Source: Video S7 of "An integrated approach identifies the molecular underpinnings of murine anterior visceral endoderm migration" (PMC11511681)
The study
The authors combine single-cell RNA sequencing, phosphoproteomics and live imaging of early mouse embryos to study the anterior visceral endoderm (AVE), a small migratory group of cells in the epithelium (visceral endoderm) that covers the embryo. One candidate from their cell communication analysis is the transmembrane signalling protein SEMA6D, expressed at higher levels in AVE cells.

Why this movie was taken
To compare AVE cells with and without Sema6d. Left panel: wild-type embryo; right panel: homozygous Sema6d knockout. Both carry the Hhex-GFP reporter, which labels AVE cells (green); other cells are unlabelled. Embryos were isolated at 5.5 days post coitum and cultured for 9 h. Each frame is a maximum intensity projection of confocal optical slices, one every 6 min; the printed clock runs from 0 to 540 min. Anterior is left and the distal tip of the embryo is at the bottom. A scale bar is drawn, but its length is not stated for this video.

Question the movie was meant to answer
How do the Hhex-GFP-labelled cells behave over time in each embryo, and does this differ between the two genotypes?

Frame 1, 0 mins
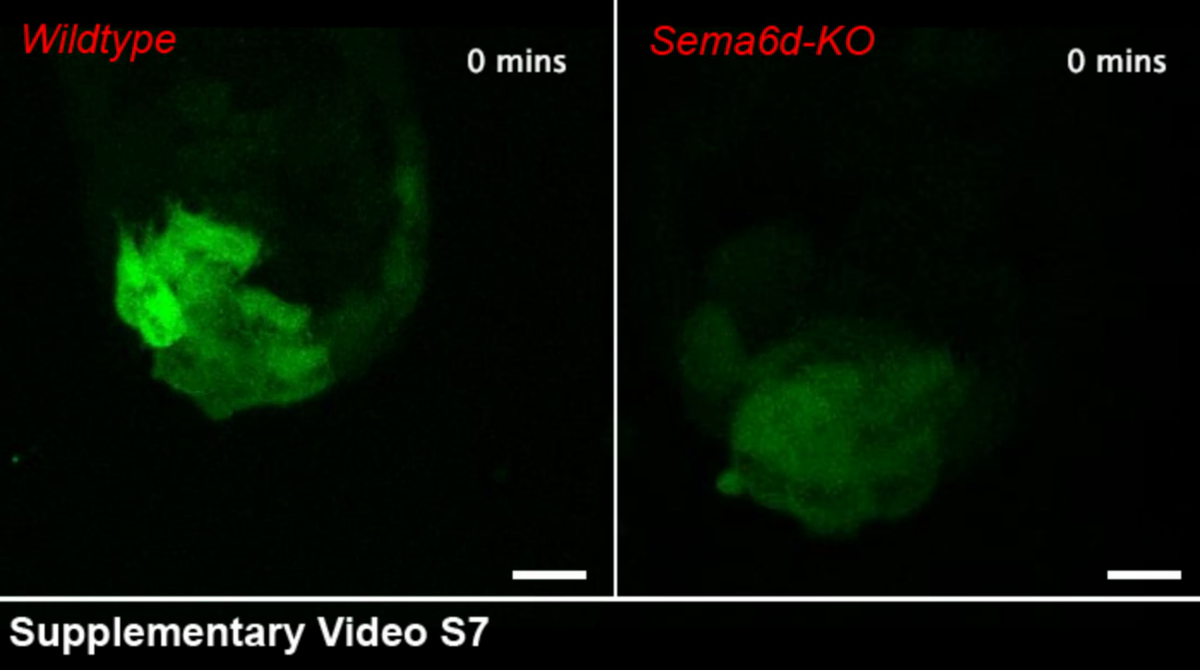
The anterior visceral endoderm (AVE) is a small group of cells within the single-layered epithelium that wraps the egg-cylinder embryo. In other work, these cells arise at the distal tip and move proximally along one side, exchanging neighbours without leaving the sheet and extending basal protrusions toward the direction of travel. They stop near the border with the extra-embryonic ectoderm, where they secrete Nodal and Wnt antagonists such as Cer1 and Lefty1, so their position fixes the anterior side and confines the primitive streak to the opposite one. SEMA6D, a transmembrane semaphorin, can act as ligand or receptor, often with plexins, to steer the cytoskeleton and adhesion; the knockout tests whether AVE cells need it to migrate.

The wild-type AVE has apparently already begun migrating: Hhex-GFP cells run from the tip up the anterior side, and the brightest leading cells send pointed projections proximally. The Sema6d-null cells mostly sit as a broad, rounded cap at the tip, with a few dim cells further up the anterior flank and no clear projections. Their weaker reporter could mean lower Hhex promoter activity, but also deeper or differently oriented tissue, and dim signal would hide thin protrusions. The embryos may also differ slightly in stage, so this single time point cannot yet show a migration defect.

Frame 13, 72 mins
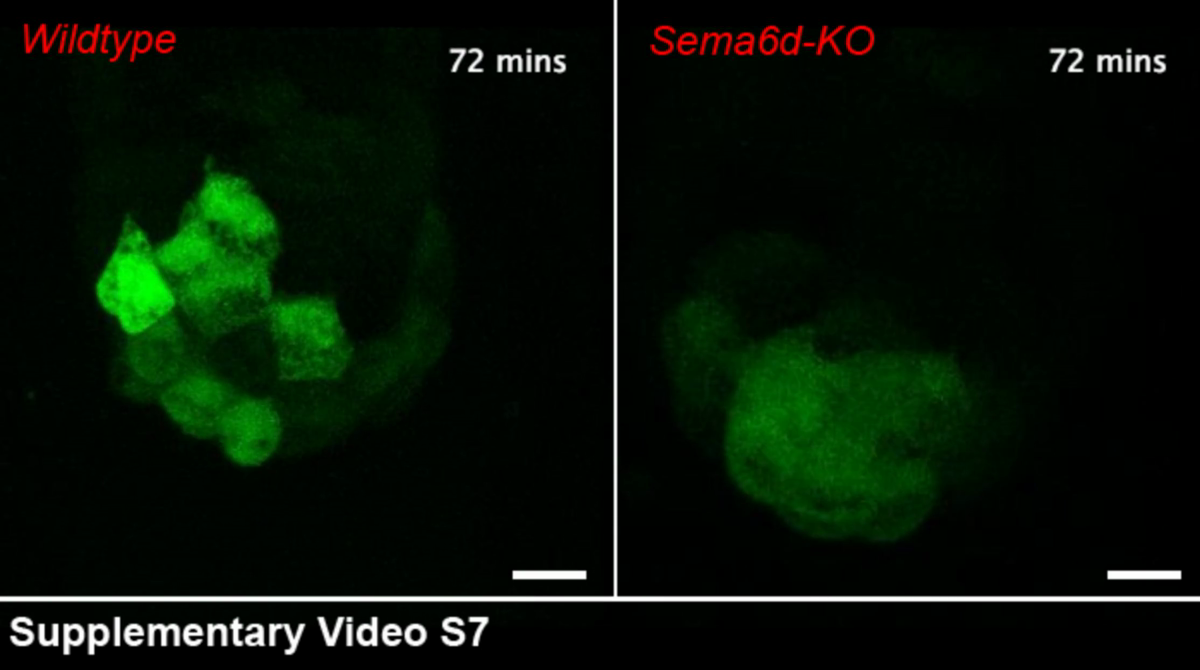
The wild-type AVE is loosening from a compact group into a spread one and gains some proximal ground. The brightest leading cell pushes a long, thin process proximally by 12 min, pulls it back by about 36 min, then builds a new pointed one by 60–72 min, but its body hardly moves. These cycles suggest repeated actin-driven probing. The labelled neighbour beside it does advance: its front moves proximally by about half a scale-bar length by 60–72 min, while the distal tip moves away. The front-to-tip distance grows by about a third, more than the roughly one-fifth widening of the embryo, so embryo spreading alone probably does not explain it. Labelled cells further back separate around a dim polygonal area, visible from 24 min. Because the visceral endoderm normally stays sealed, this is probably a weakly labelled or unlabelled cell lying between them, as expected if neighbours rearrange within the sheet. A cell at the tip rounds up by 72 min, possibly to divide.

The Sema6d-null cap changes outline but stays at the tip, with no clear proximal advance or visible projections. That fits impaired motility, but a later start to migration remains possible.

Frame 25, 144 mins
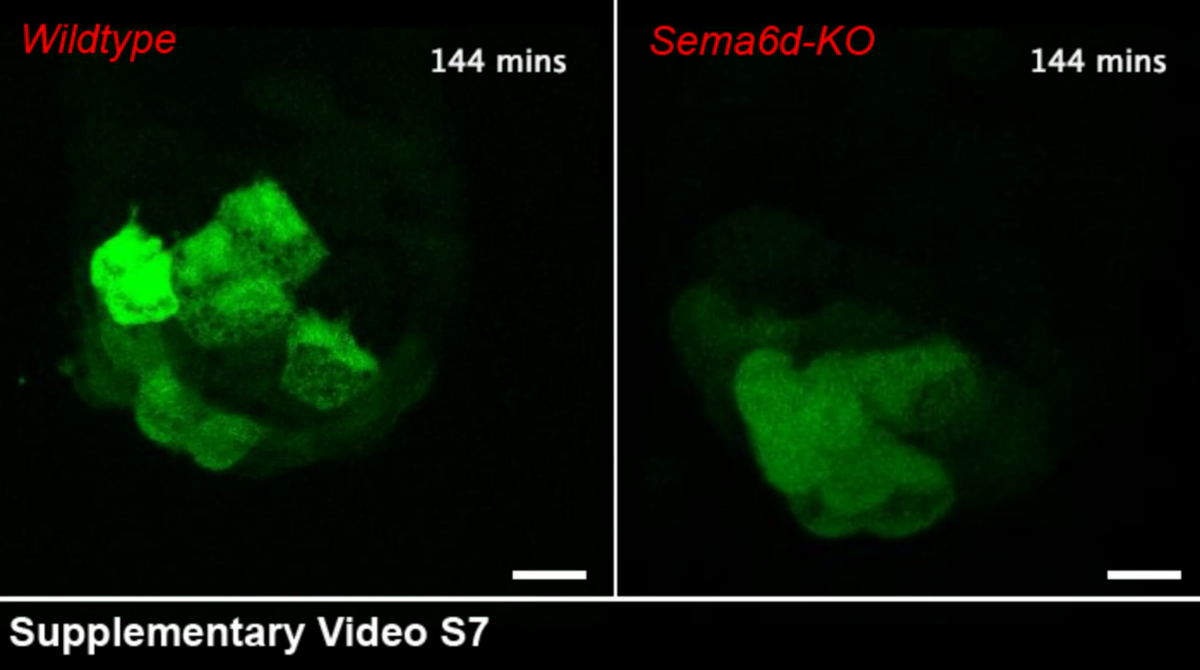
The wild-type AVE keeps probing proximally, but its net movement is mostly sideways. The brightest leading cell narrows behind one process until about 96 min, then widens and carries several finger-like or forked projections at 108–138 min, which are shorter by 144 min. Its neighbour regrows a spike at 120 min, shortens it, and points again at 138 min. This turnover suggests that actin-driven extension is not matched by lasting traction at this stage. The labelled cells also spread laterally around the widening dim area, consistent with weakly labelled neighbours between them, though embryo widening could contribute. Small GFP-poor spots in their cytoplasm are probably the vacuoles typical of visceral endoderm. The rounded tip cell flattened by 84 min without a clear daughter pair, so the suggested division is not supported.

The Sema6d-null cells are not inert. Their cap becomes lobed and more indented, and a short point rises from its proximal edge at 84 min and again at 108 min, each soon lost. These brief points suggest weak or early proximal probing, while the group as a whole stays at the tip. Overlapping cells in projection could hide other protrusions.

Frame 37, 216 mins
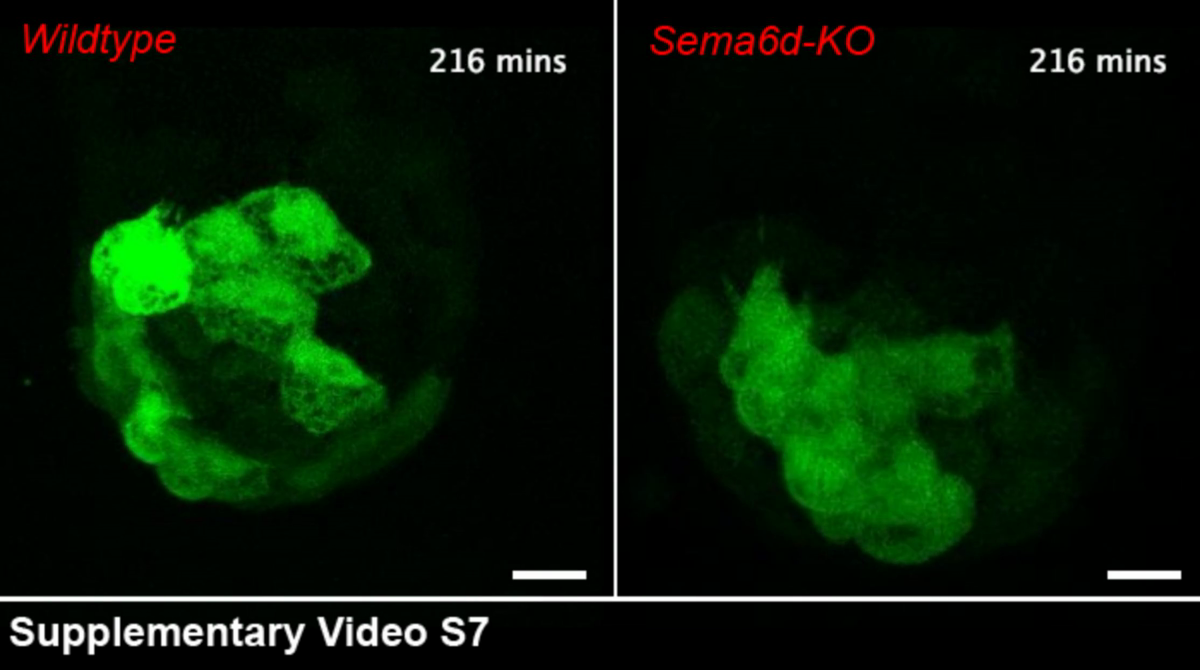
The Sema6d-null cells have now begun to reach clearly proximally. One extends a spike by 174 min and a more anterior neighbour follows by 180 min. The first tapers at 192 min and withdraws by 204 min, while the anterior one becomes long and pointed and carries fine projections at 216 min. Its front now lies clearly proximal to the old cap edge, so Sema6d is not strictly required to build or orient protrusions. Whether the cell body will follow is unclear: the mutant group also extends distally and laterally, suggesting that stretching or embryo growth contributes. Delayed or less productive migration remains possible.

The wild-type AVE keeps probing without net proximal gain. Its brightest cell extends a long process at 180–192 min, loses it by 204 min and shows only short spikes at 216 min. The lateral cell, which had met the main group only near one corner, shares a broader junction with it by 180 min, consistent with neighbour rearrangement, though projection overlap could mimic contact. A cell on the anterior flank nearer the tip also begins to brighten from about 192 min.

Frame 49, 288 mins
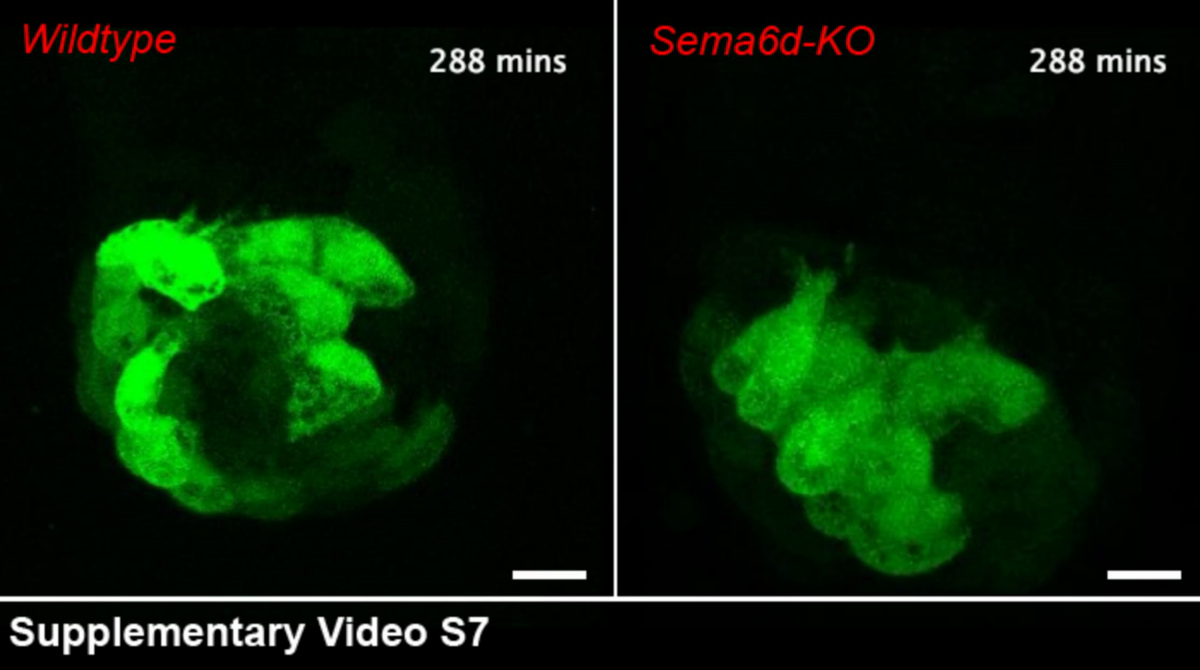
The wild-type AVE is now spreading laterally rather than advancing, while a trailing cell closes in from behind. The brightest leading cell makes short, forked projections around 240 min, loses them, then flattens sideways with fine spikes by 288 min. Its neighbours shift laterally and their front settles back distally, giving the group a more even proximal edge. In other embryos AVE cells stop proximally and move sideways at the extra-embryonic border, but there they show few or no protrusions (PMC3274502). The sideways spread therefore fits arrival at that border, whereas the continuing spikes do not fit it well, and the border is unlabelled here. Nearer the tip, a flank cell brightens, elongates and ends in finger-like projections, its front now clearly more proximal, consistent with active following.

The Sema6d-null leading cell withdraws its process by 252 min, then rebuilds a long one by 276 min that forks at 288 min, without clear net advance. A lateral arm also extends as a dim gap opens below it. Probing and spreading therefore persist without Sema6d, but most labelled cells remain well behind this front.

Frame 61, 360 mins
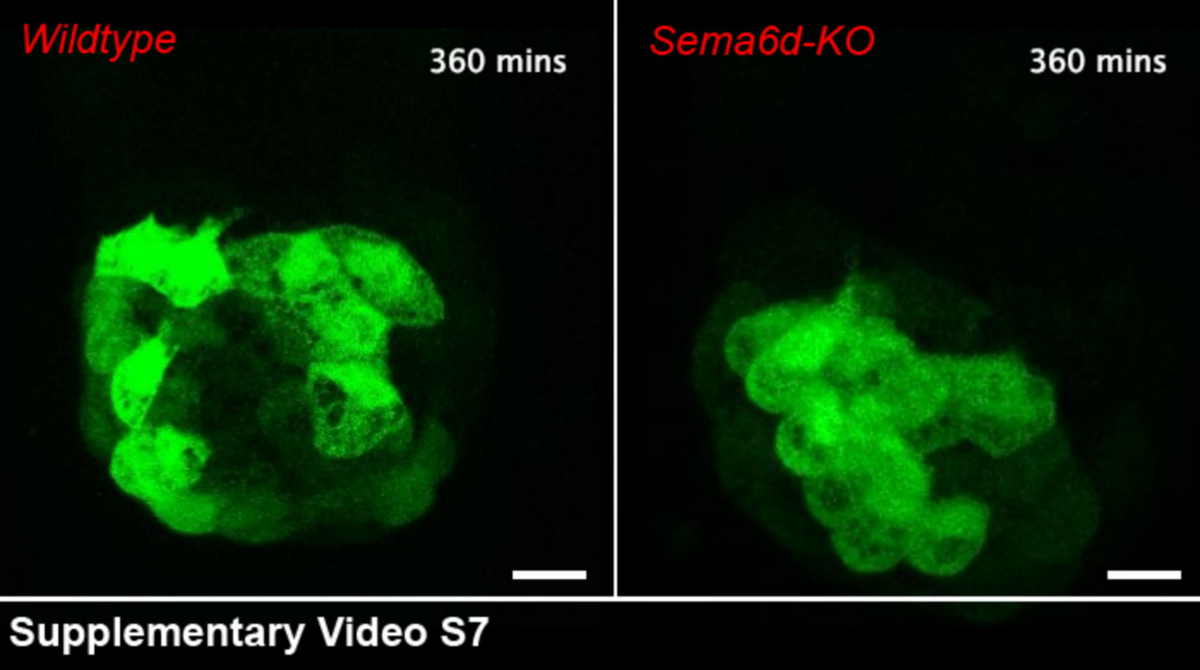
The wild-type AVE holds its proximal front while its cells partly separate along the flank. The brightest leading cell stays broad and flattened and keeps remaking thin spikes, ending with a forked one at 360 min. Such persistent probing is unusual for cells stalled at the extra-embryonic border, so arrival there remains only one explanation. The flank cell narrows into a spindle by 336 min, its rear drawn to a point beside the trailing cell. That suggests its rear contact is shrinking, but its front gains no lasting ground, which weakens my earlier reading of active following. A lateral cell shows larger GFP-poor vacuoles, probably endocytic.

A Sema6d-null cell at the distal end of the labelled group probably divides: it rounds at 300–312 min, broadens at 318 min and becomes two rounded bodies by 324–336 min, which then flatten against their neighbours. Proliferation thus probably continues without Sema6d; in other embryos, visceral endoderm divisions accompany AVE migration (PMC6553843). The mutant leading cell keeps its long process until about 336 min, then largely withdraws it by 348 min, leaving a rounded front with only a faint, short projection. The group changes shape without proximal gain, consistent with protrusions that fail to produce lasting traction.

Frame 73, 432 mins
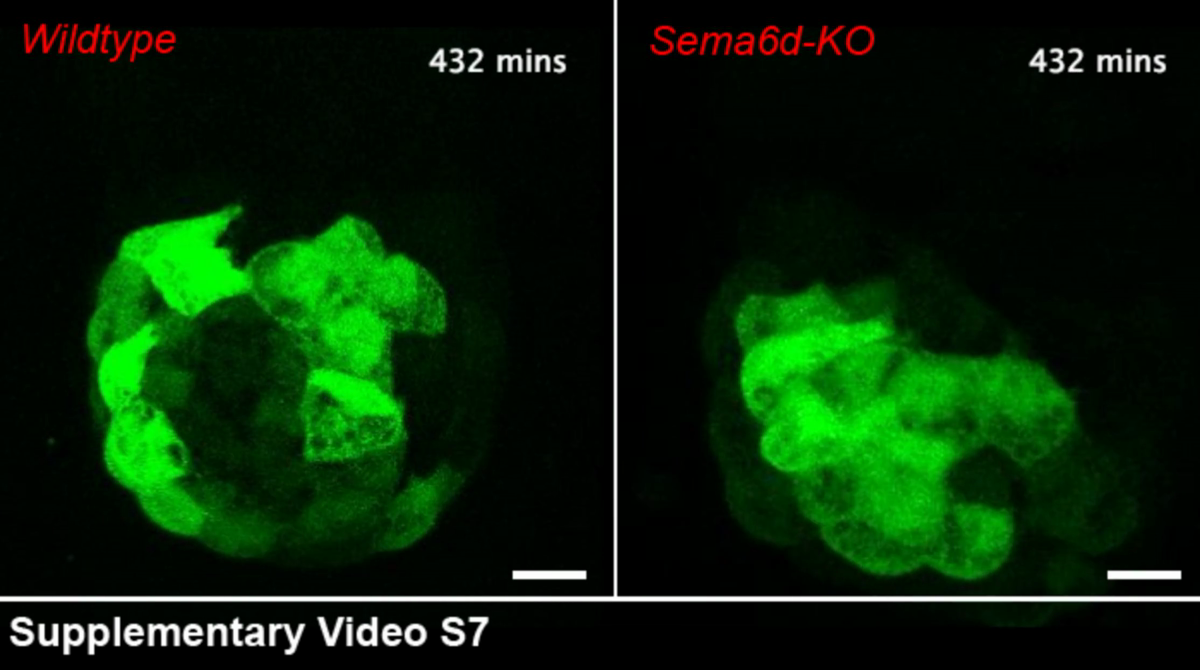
A wild-type AVE cell probably divides at the lateral edge of the group. This outermost cell shortens and rounds at 372–384 min, then appears as two rounded bodies by 390 min, which flatten back into the sheet by about 414 min. Some of the group's lateral spread therefore probably comes from new cells. The brightest leading cell is smooth by 396 min, then builds a large pointed process by 414 min that persists at 432 min, angled toward its lateral neighbours. Its contact with them narrows to a small junction, so the group is loosening again. The trailing cell sends a spiky process toward the dim central area at 372–384 min, then retracts it and abuts the flank cell, so the separation I described was partly temporary.

The Sema6d-null leading cell rebuilds its process and at 384–390 min sends out a thin filament more than a scale-bar length long, over the dim cells ahead. The filament is gone by about 402 min, and the cell flattens sideways by 432 min. A distal cell also points laterally and rounds again. Long-range probing thus persists without Sema6d, but neither embryo turns protrusion into clear proximal gain over this interval.

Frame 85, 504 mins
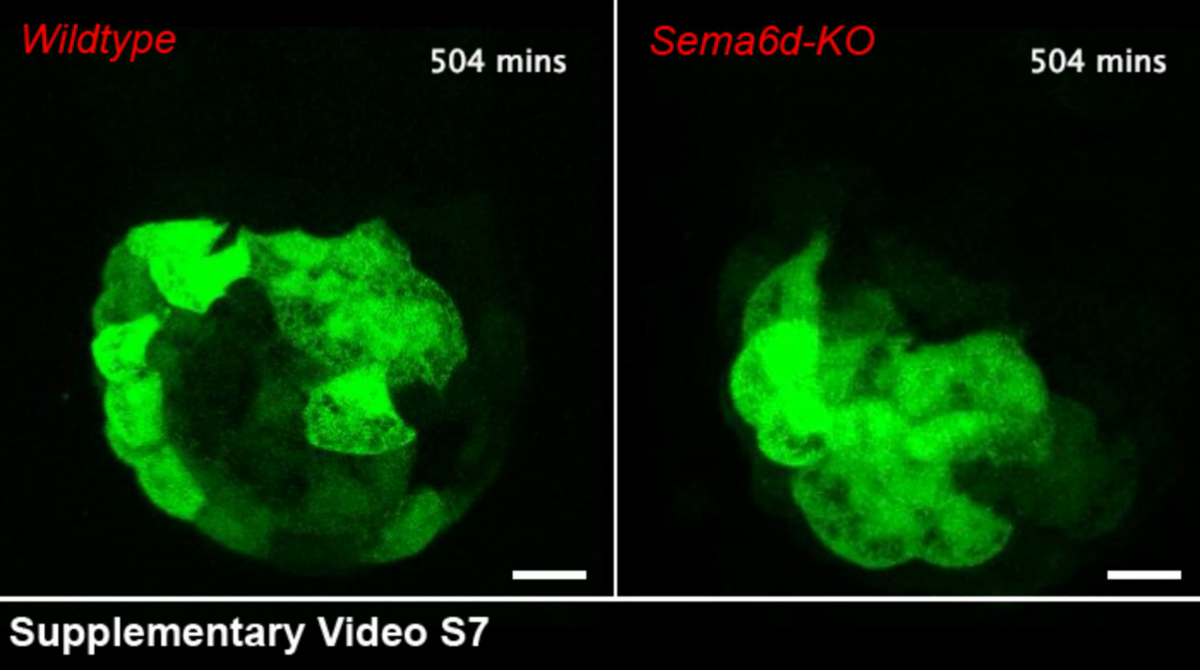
The wild-type AVE keeps its proximal front while its lateral part gains cells and spreads. The labelled cell beside the leader swells and rounds by 432–438 min and appears as two bodies by 444 min, probably another division. The smaller one sits against the leader, and both flatten into a sheet with a fine, irregular edge. The leader adds a second, lateral projection by about 486 min, leaving a notch between its two arms. The vacuolated cell stays linked by thin strands at 468 min, rounds by 492 min, then becomes angular again without dividing, suggesting changing contacts and tension. The flank cells shorten into a compact chain, although one re-forms a thin point toward the leader.

In the Sema6d-null embryo the brightest leading cell gathers from its sideways stretch into a compact shape by about 474 min and presses against a second bright cell behind it. The dimmer cell ahead builds a broad, tapered process, mostly between 492 and 504 min. It is more substantial than the thin filament seen at 390 min but does not reach as far, and one fresh extension cannot show that the cell body will follow. The lateral arm shortens after briefly pointing proximally around 468 min.

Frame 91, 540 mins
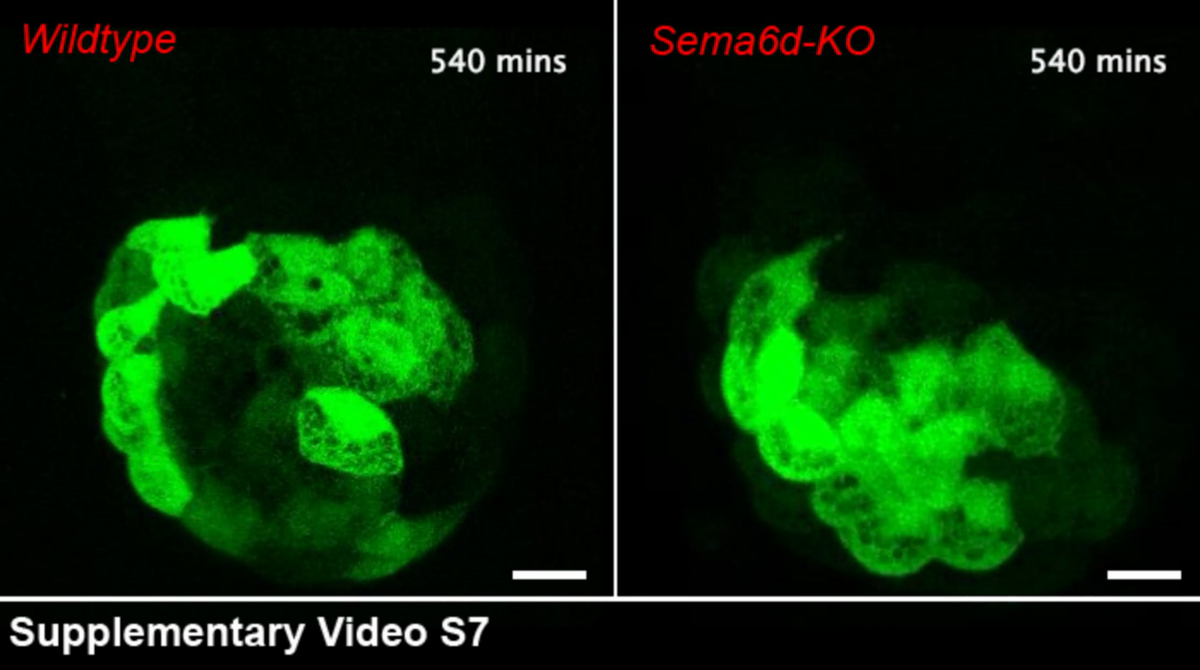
The Sema6d-null cells end the movie still probing, without the front cell converting its reach into clear further advance. Its process persists but thins and bends laterally, while its vacuolated body stays stretched along the anterior flank. Behind it, the two bright neighbours that had pressed together come apart again from about 522 min, and the upper one lengthens along the flank; they were already distinct cells before they met, so no division is needed to explain the pair. The lateral arm spreads and becomes angular, but most labelled cells remain in one contiguous group, with dim tissue on its posterior side.

The wild-type leader extends a proximal spike around 522 min, then shortens it, while its lateral arm keeps reaching toward its neighbours. A flank cell stretches a point up to the leader's rear and appears to touch it from about 516–522 min, reconnecting the flank chain with the front. The vacuolated cell now appears separated from the main sheet, probably by weakly labelled cells.

Overall, both genotypes make protrusions. The wild-type cells started further proximally and ended dispersed, while the mutant cells started as a distal cap and stayed together. One embryo each, and possibly different stages, limits that comparison.

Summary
AVE cells migrate within the visceral endoderm, probing with protrusions and exchanging neighbours while the epithelium normally stays sealed. Once proximal, they help set the anterior side.

The wild-type Hhex-GFP cells already reached up the anterior flank at 0 min. In the first 72 min one leading neighbour advanced by about half a scale-bar length; afterwards the front held or settled back in the field while the distal tip moved away. The front-to-tip distance grew about 1.7-fold over 540 min, against about 1.4-fold for embryo width. Labelled cells separated around a dim area from 24 min and spread laterally by 288 min. Two of them probably divided, at about 384–390 and 438–444 min. By 540 min they formed a flank chain touching the leader, a lateral sheet and one separated cell.

The Sema6d-null cells began as a distal cap, made short points at 84 and 108 min, and clear proximal processes from 174 min. They forked at 288 min, sent a filament over a scale-bar length long at 384–390 min and built a broad process at 492–504 min. A distal cell probably divided at about 312–336 min. The group lengthened but stayed contiguous, with dim tissue on its posterior side. Embryo growth or flattening probably contributed to spreading in both.

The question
The movie answers this partly. Wild-type cells start proximally, probe repeatedly, gain some early ground and then disperse laterally (0, 72, 288 and 540 min). Sema6d-null cells also change shape and make long, oriented protrusions (216, 288, 390 and 540 min), so protrusion does not strictly require SEMA6D. They differ mainly in distribution: mutant cells remain contiguous and more distally concentrated (432 and 540 min), consistent with inefficient or delayed migration. However, most of the wild-type climb happened before the movie, and the mutant front does move somewhat proximally, as do the dim cells ahead of it. The mutant's lowest tissue also runs past the panel edge from about 300 min, so its tip cannot be followed. With one embryo each, different starting states and no tracked reference cells, the movie cannot separate impaired migration from delay or establish its cause. Nor does it show that the wild-type cells reached the extra-embryonic border: cells stalled there usually show few protrusions (PMC3274502), whereas these kept probing.

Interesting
First, wild-type labelled cells come to surround a dim area, whereas mutant cells stay mostly contiguous. SEMA6D might promote neighbour exchange or loosen AVE–AVE adhesion. Yet a coherent patch is the usual wild-type pattern, and scattering is described when planar polarity is disturbed (PMC3274502). Alternatively, the dim cells may be AVE cells with little accumulated GFP: in a fixed post-migration embryo of the same study, Hhex transcript fills a GFP-poor anterior patch beside GFP-positive cells. Confidence is low. Membrane labelling, cell tracking and Hhex transcript staining of stage-matched mutants could test this.

Second, Hhex-GFP brightens about 2.4-fold in the brightest mutant tissue between 0 and 288 min and keeps rising to 540 min, while the empty background stays near zero; wild-type flank cells brighten too, but the leader is close to display saturation. Reporter accumulation could mean that AVE identity matures without SEMA6D, but tissue flattening, overlap or turning toward the objective could contribute. I am confident of the brightening, but not its cause. A constitutive second reporter and Hhex or Cer1 transcript staining would separate these.

Third, GFP-poor vacuoles are visible in wild-type lateral cells from about 108–144 min and large by 306–360 min; mutant cells show them clearly later. They fit the apical endocytic vacuoles of visceral endoderm (PMC6629654), but culture stress or clearer optical views as cells flatten could add to them. I am fairly sure they are vacuoles; their significance is uncertain. Labelled dextran uptake, lysosomal markers and freshly fixed, stage-matched embryos could distinguish these.

